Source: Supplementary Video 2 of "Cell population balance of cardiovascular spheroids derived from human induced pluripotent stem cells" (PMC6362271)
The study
The authors differentiate human induced pluripotent stem cells (line iPSK3) towards heart and vascular cells, in flat monolayers (2D) or as spheroids (3D), and test how seeding density and drugs acting on the cytoskeleton and YAP signalling affect the cell types formed.

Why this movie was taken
It is part of the basic description of the 3D cultures; a companion movie shows a 2D monolayer. The text cites it for spheroids made by dissociating day-15 monolayer cells, differentiated with the Wnt activator CHIR99021 then the Wnt inhibitor IWP4, and reseeding them in ultra-low attachment 24-well plates. The supplement labels it day 17 of culture. No drug treatment is mentioned. It is a single greyscale transmitted-light view, apparently phase contrast, with no fluorescent marker; grey levels do not report a molecule. Frame interval, duration and scale are not given, and no clock or scale bar is visible in the frames supplied.

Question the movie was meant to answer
Do the spheroids show any spontaneous activity at this stage, and if so, where and with what timing?

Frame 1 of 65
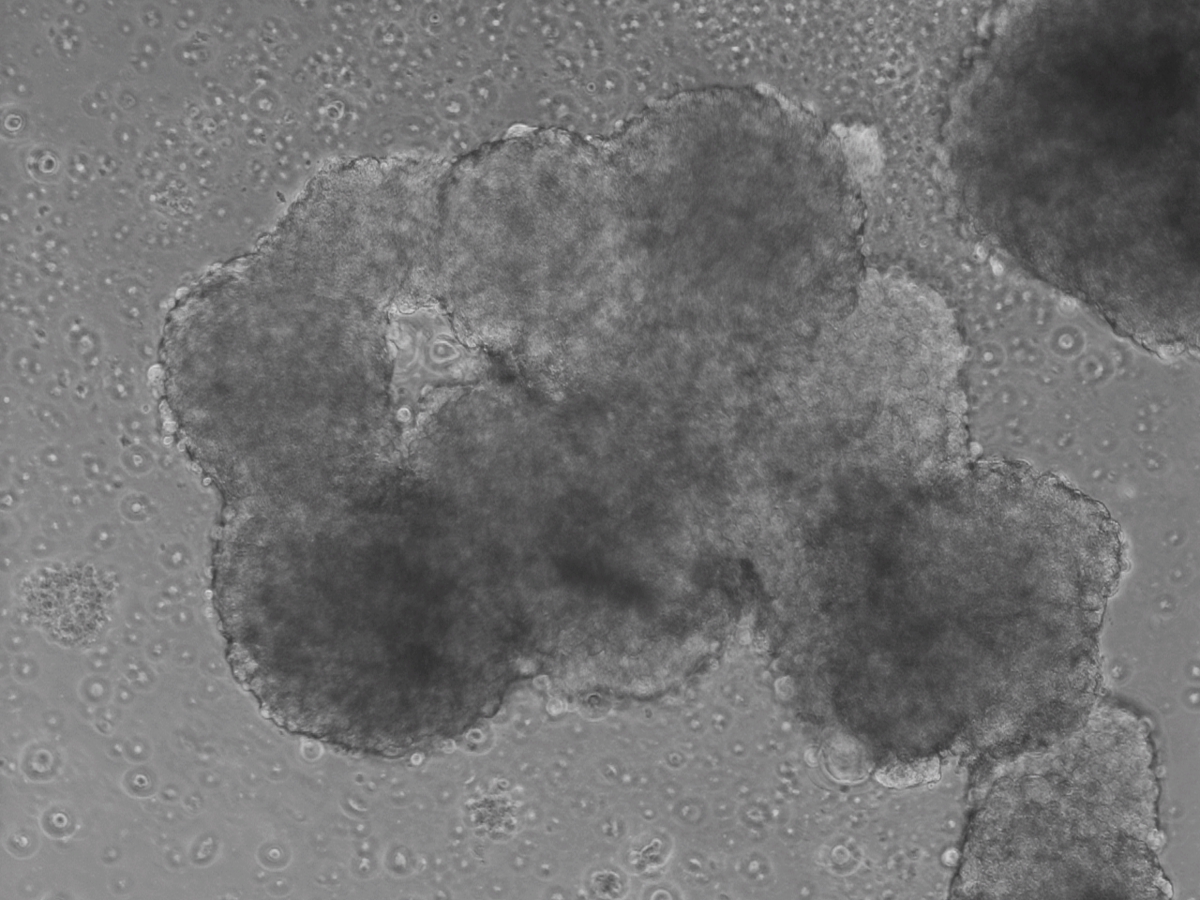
The cells here are human iPSC derivatives steered toward heart by switching Wnt signalling on and then off, then dissociated and reseeded where they cannot grip the plate. Deprived of a substrate, they have bound to one another, probably largely through cadherins. Several rounded lobes now share continuous tissue, with one cleft still open between them, which suggests that separate spheroids met and are fusing. The darkest cores are where the tissue is thickest and passes least light; they do not mark a cell type. A denser neighbour lies apart from the cluster, another lobe abuts its lower end, and rounded single cells and small clumps, probably unincorporated or dying, litter the medium.

In other iPSC cultures, immature cardiomyocytes depolarise spontaneously; calcium enters, triggers further release from the sarcoplasmic reticulum, and sarcomeres shorten. Gap junctions pass the depolarisation between cells, so coupled tissue beats together, while non-muscle cells are dragged passively or interrupt conduction. The movie therefore asks whether any lobe beats, and whether joined lobes share a rhythm, which would suggest electrical as well as mechanical joining. The tissue looks cohesive with mostly well-defined borders, but one still frame cannot show whether it is contracting, relaxed or quiescent.

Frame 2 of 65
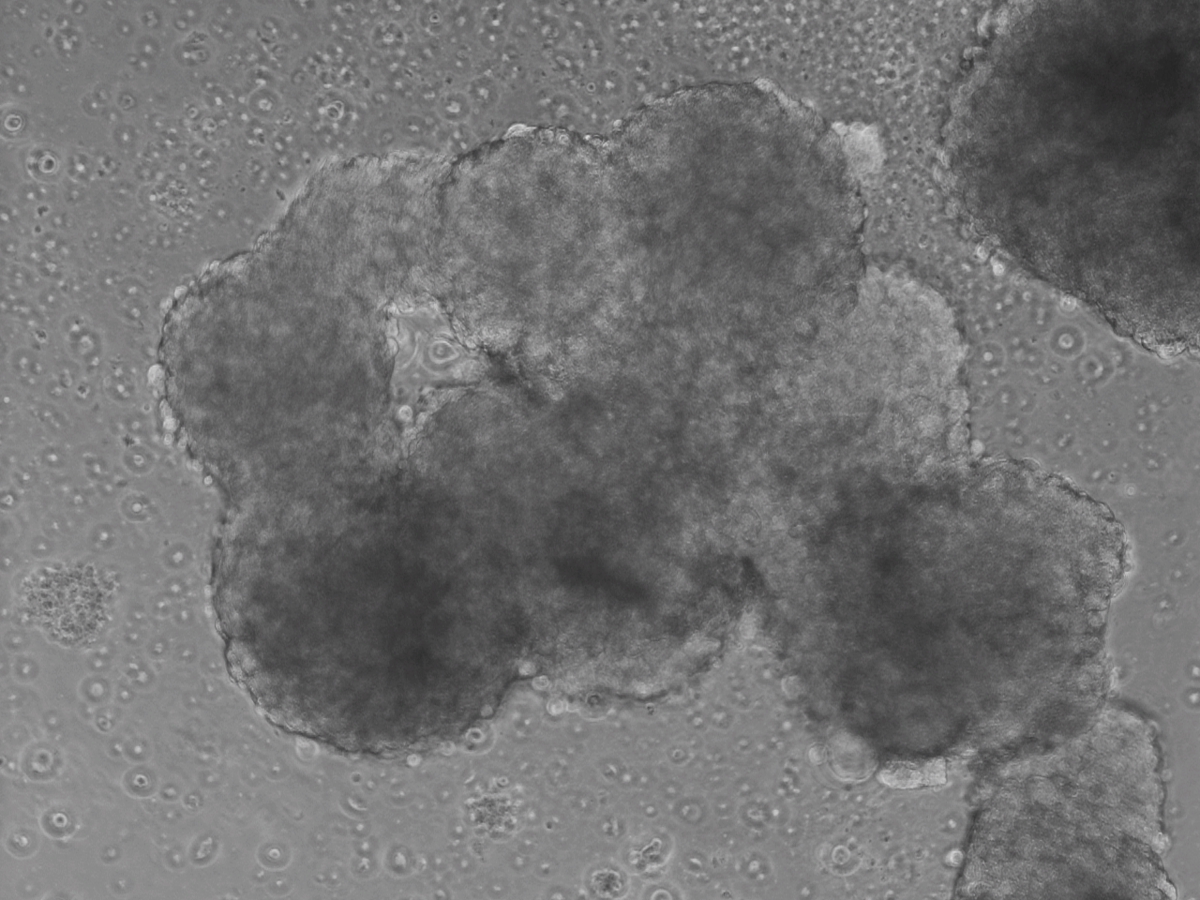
Part of the tissue is probably contracting or relaxing. The lower right lobe and the lobe abutting its lower end shift slightly outward, away from the main cluster, and the texture inside the larger lobe deforms, with its lower margin darkening. The top of the upper lobe also edges outward, while the far left border barely moves. Debris in the medium stays in place, so stage drift or bulk flow is unlikely, and a single frame step seems too short for growth or migration to reshape so much tissue.

Cardiomyocyte sarcomeres are the likely force generators, but the direction is ambiguous: the lobes may be recoiling as an earlier contraction relaxes, or being pulled by shortening elsewhere. The two right-hand lobes moving together suggests that they are mechanically attached; it does not show electrical coupling. One displacement is not yet a beat, which would require the tissue to return and repeat the motion.

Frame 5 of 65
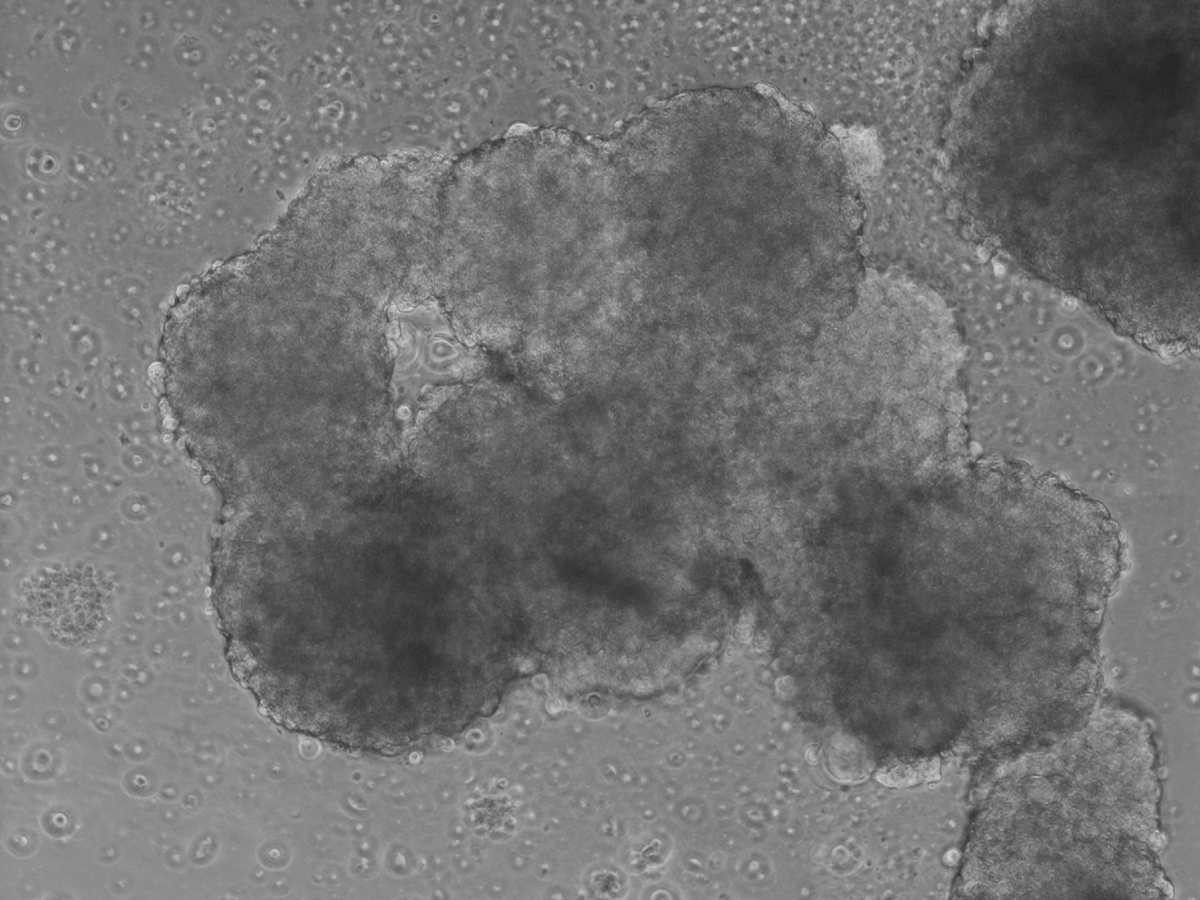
Most of the tissue has reversed its displacement, which supports a brief muscle twitch. The lower right lobe travels slightly farther outward at first, then draws back toward the cluster, carrying the attached pale cells at its lower margin. The upper lobe's crown also withdraws, apparently starting while the lower lobe is still moving out, so the regions may be slightly out of step. The left-hand lobes join in: their outer border, still in frame 2, slides toward the shoulder of the cluster by about as much as the crown moved, and has not fully returned by frame 5. By then the borders and internal texture are sharper again, so the tissue has slowed or paused. Debris hardly moves.

If this quieter state is rest, the outward excursion was probably the active phase, with shortening cardiomyocytes tilting or squeezing the linked lobes, and the return was relaxation: calcium is pumped back into stores or out of the cell, cross-bridges detach, and stretched tissue recoils. That makes the recoil reading of frame 2 less likely, though not excluded. One excursion and return gives no rhythm yet, and the apparent lag could reflect passive mechanics rather than conduction delay.

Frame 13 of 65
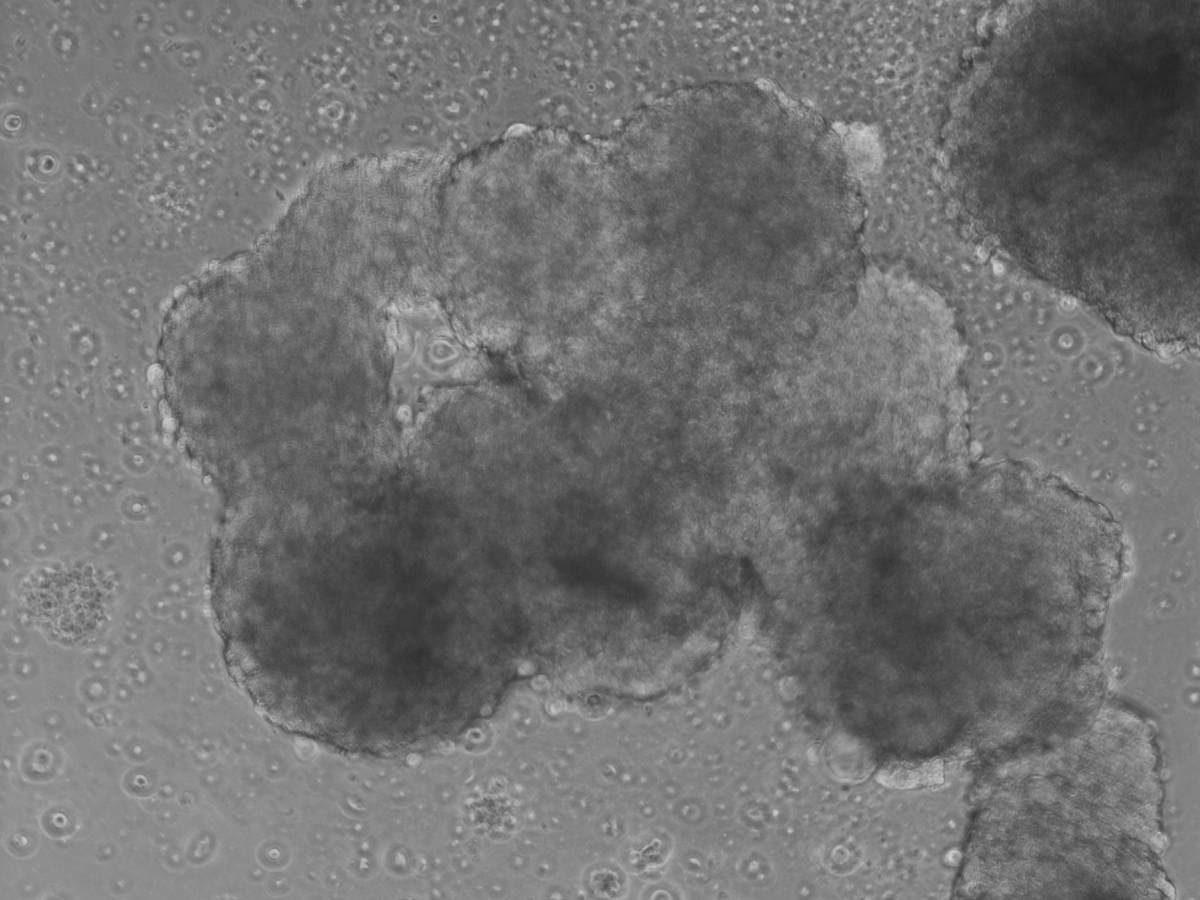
The main cluster rests through most of this interval and then appears to start a second twitch. From frames 5 to 12 its borders hold position, supporting the reading of this state as relaxation between beats. In frame 13 the upper crown edges outward again, while texture smears in both the lower right lobe and the left-hand lobes; debris remains crisp. In other iPSC-derived cardiomyocytes, such pauses end when slow inward currents and spontaneous calcium release bring the membrane to threshold; something similar is probable here. Onsets near frames 2 and 13 suggest roughly 11 frames between beats, but one interval cannot establish regularity.

The pause is not shared by all the tissue. In frames 8 and 9 the lobe abutting the lower right lobe swings sideways, back under the cluster and opposite to its outward move in the first twitch, then returns by frame 10, while the larger lobe touching it keeps still. In the same frames the separate neighbour's border smears and shifts, then recoils, with nearby debris in place. Both probably contain cardiomyocytes firing while the main cluster is between beats.

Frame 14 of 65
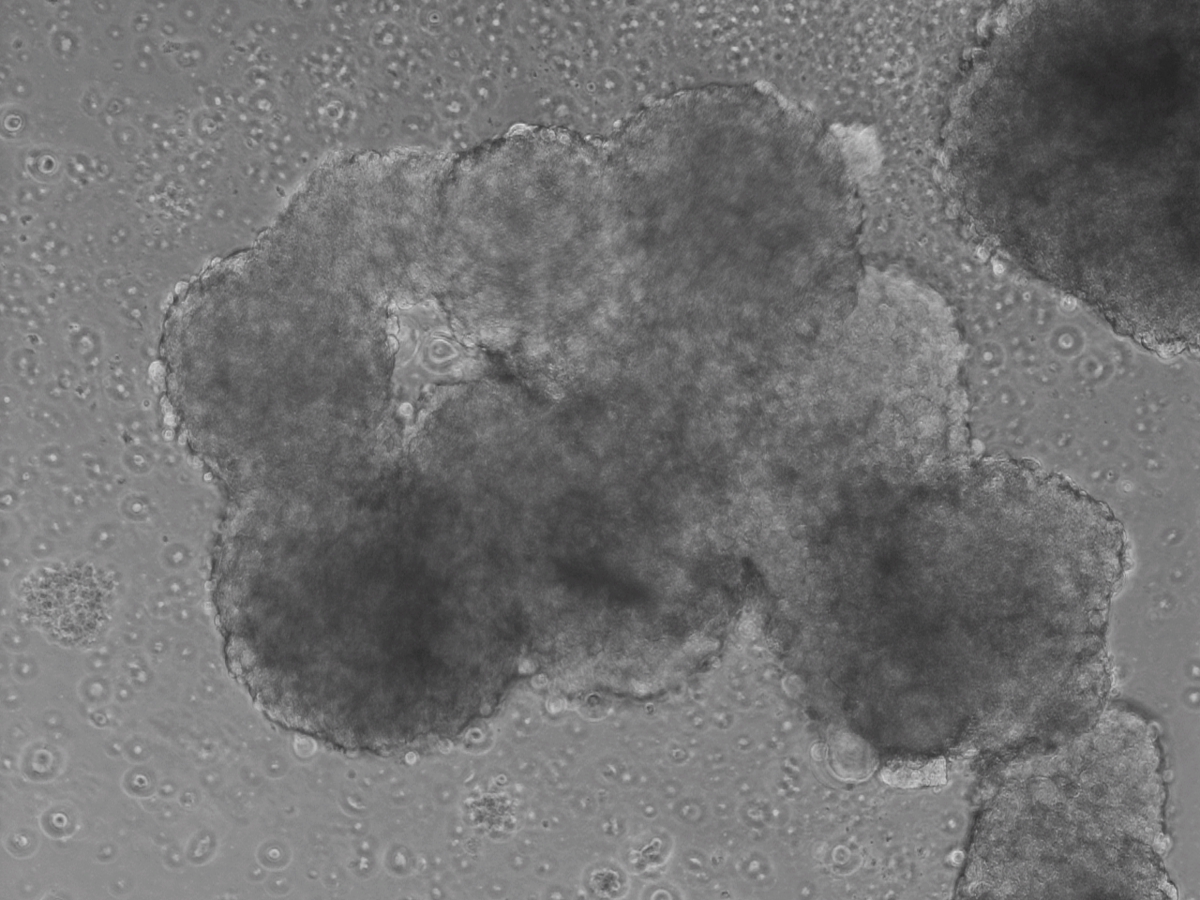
The second twitch has probably reached its slow phase in the lower right lobe, near peak shortening or just past it. Borders and cell texture that were smeared there in frame 13 are crisper again, so that lobe is moving less, but it has not returned: it and the lobe at its lower end have edged farther outward, as in the first twitch. The left-hand lobes make their main move in this same step. The lower left lobe's rim and the small round cell at the foot of the cleft shift toward the shoulder by at least as much as the right side moves. Debris stays put.

In cardiomyocytes generally, shortening slows as force balances the elastic load of surrounding tissue, before calcium removal releases the cross-bridges; that probably explains the pause on the right. The left lobes therefore take a full part in the beat, a little later than the crown, although contractile cells there and passive pulling from neighbours remain equally possible. Repeating a similar outward movement supports beating, though the return stroke of this second twitch is not yet clear.

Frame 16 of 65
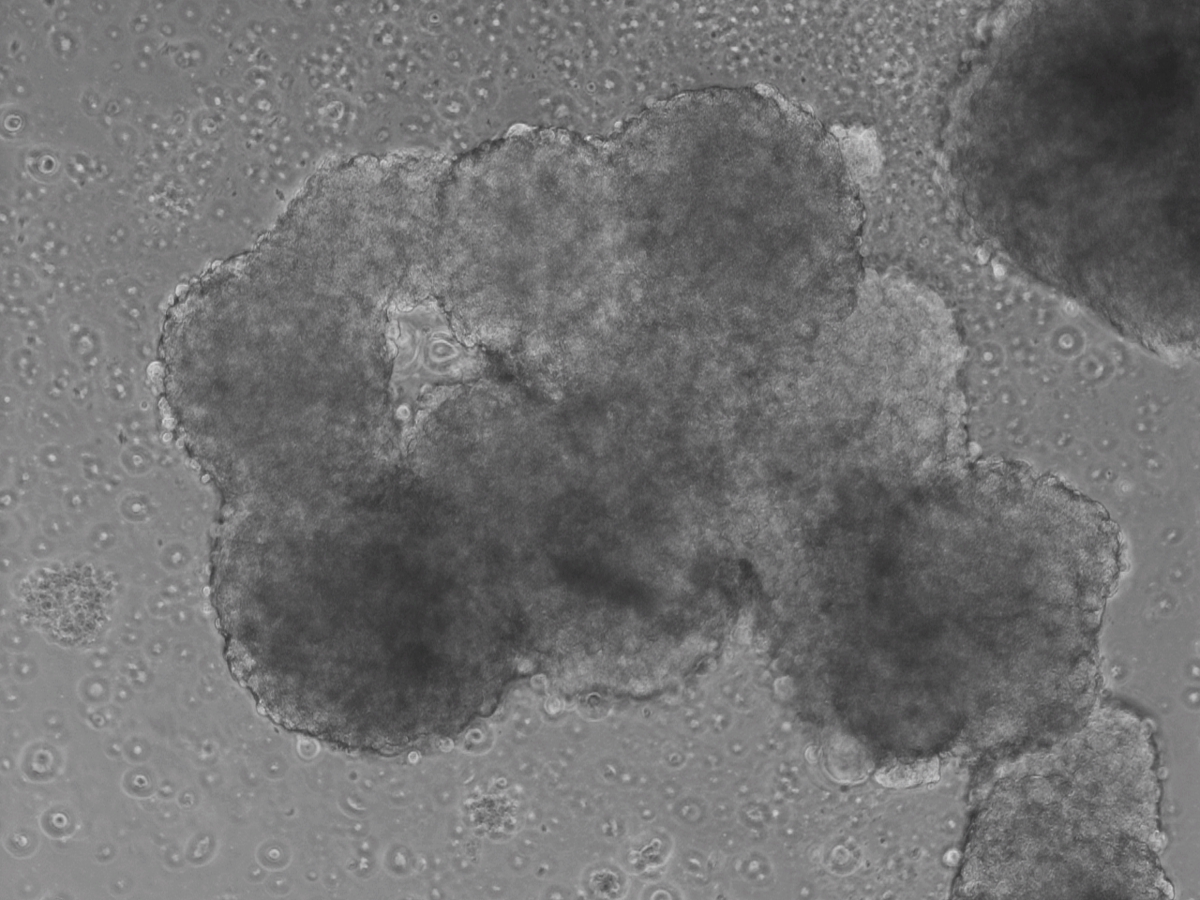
The main cluster now makes the return stroke that frame 14 left unclear, so the second twitch repeats the first: out, then back. The lower right lobe draws toward the cluster in both steps, its pale marginal cells and the lobe abutting it travelling along, while the upper lobe's crown sinks inward. As calcium is cleared and cross-bridges detach, stretched tissue probably recoils, though active shortening elsewhere could still be pulling these lobes inward.

The separate, denser neighbour meanwhile starts a second twitch of its own. Its border cells, sharp until frame 15, smear and shift in frame 16, while debris just beside them stays crisp. This comes eight frames after its twitch at frame 8, shorter than the cluster's 11, and that earlier twitch happened while the cluster was at rest. Fluid pushed by the cluster therefore cannot easily explain it. With no tissue bridge visible between them, the neighbour probably carries its own pacemaking cells and follows its own timing, whereas the joined lobes move nearly together. One interval does not yet establish its rhythm.

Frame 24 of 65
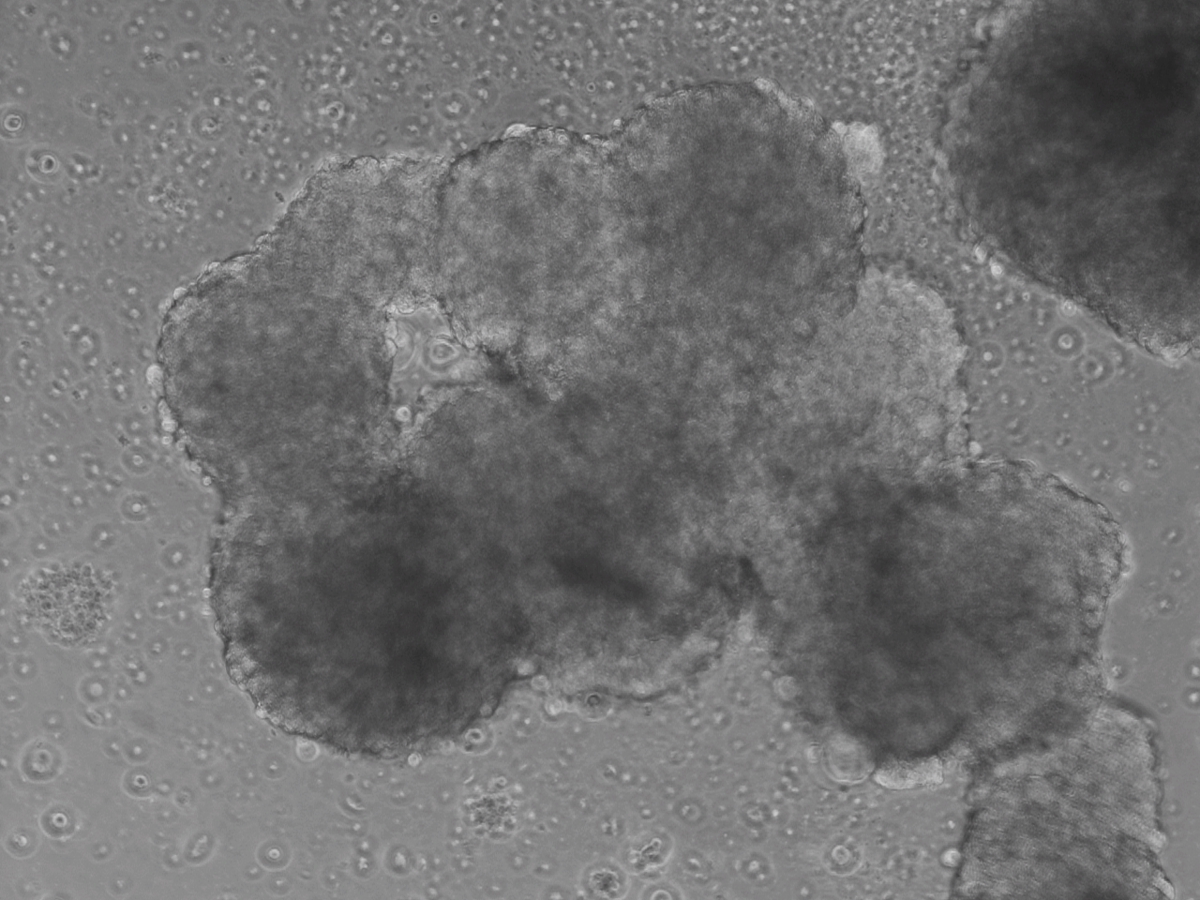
The main cluster rests after its second twitch, then appears to start a third. Through frame 23 its borders hold position. In frame 24 the upper lobe's crown edges outward, and texture smears across the lower right lobe and the lobe abutting it, while debris stays crisp. Onsets near frames 2, 13 and 24 give two intervals of about 11 frames, now supporting a regular rhythm rather than isolated twitches. Pacemaking cells somewhere in the joined tissue probably reach threshold at steady intervals, although neither their position nor electrical coupling is visible.

The abutting lobe swings alone again, farthest in frame 20, twelve frames after its last solo move. The larger lobe just across the junction stays still, so the lobe is probably shortening under its own trigger, or being pulled by tissue beyond the view. The separate neighbour recoils from its second twitch by frame 19, and in frame 24 its border shifts again: a third twitch, eight frames after the second. It starts in the same frame as the cluster this time, whereas it lagged by three frames before, so the two are not keeping a fixed offset.

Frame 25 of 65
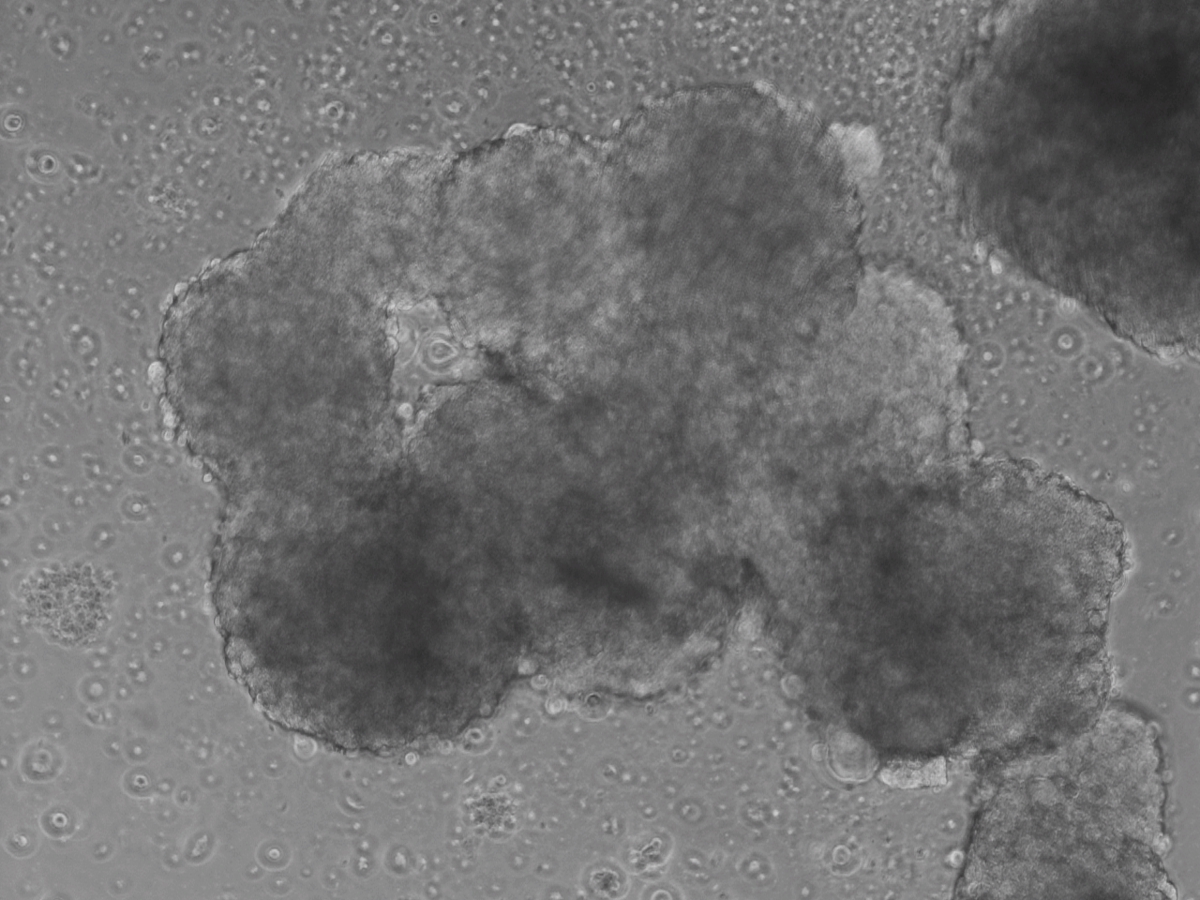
The third twitch has reached the slow phase seen in frame 14, at least in the lower right lobe: its marginal cells, smeared in frame 24, are crisper again, with the pale cells beneath it and the abutting lobe displaced outward. Shortening there has probably slowed near its peak. The upper lobe is out of step, its crown slipping inward with its texture still streaked. That repeats the lag suspected in the first twitch, though conduction delay and passive pulling remain indistinguishable.

The separate neighbour, which began to move in frame 24, is now on its recoil. Its border facing the cluster is smeared and slightly retracted while nearby debris stays sharp. The neighbour began about three frames after the cluster last time (frames 13 and 16) but together with it now. That changed offset argues against one shared trigger or fluid pushed by the cluster, and favours an independent, faster pacemaker, with about eight frames between beats rather than 11.

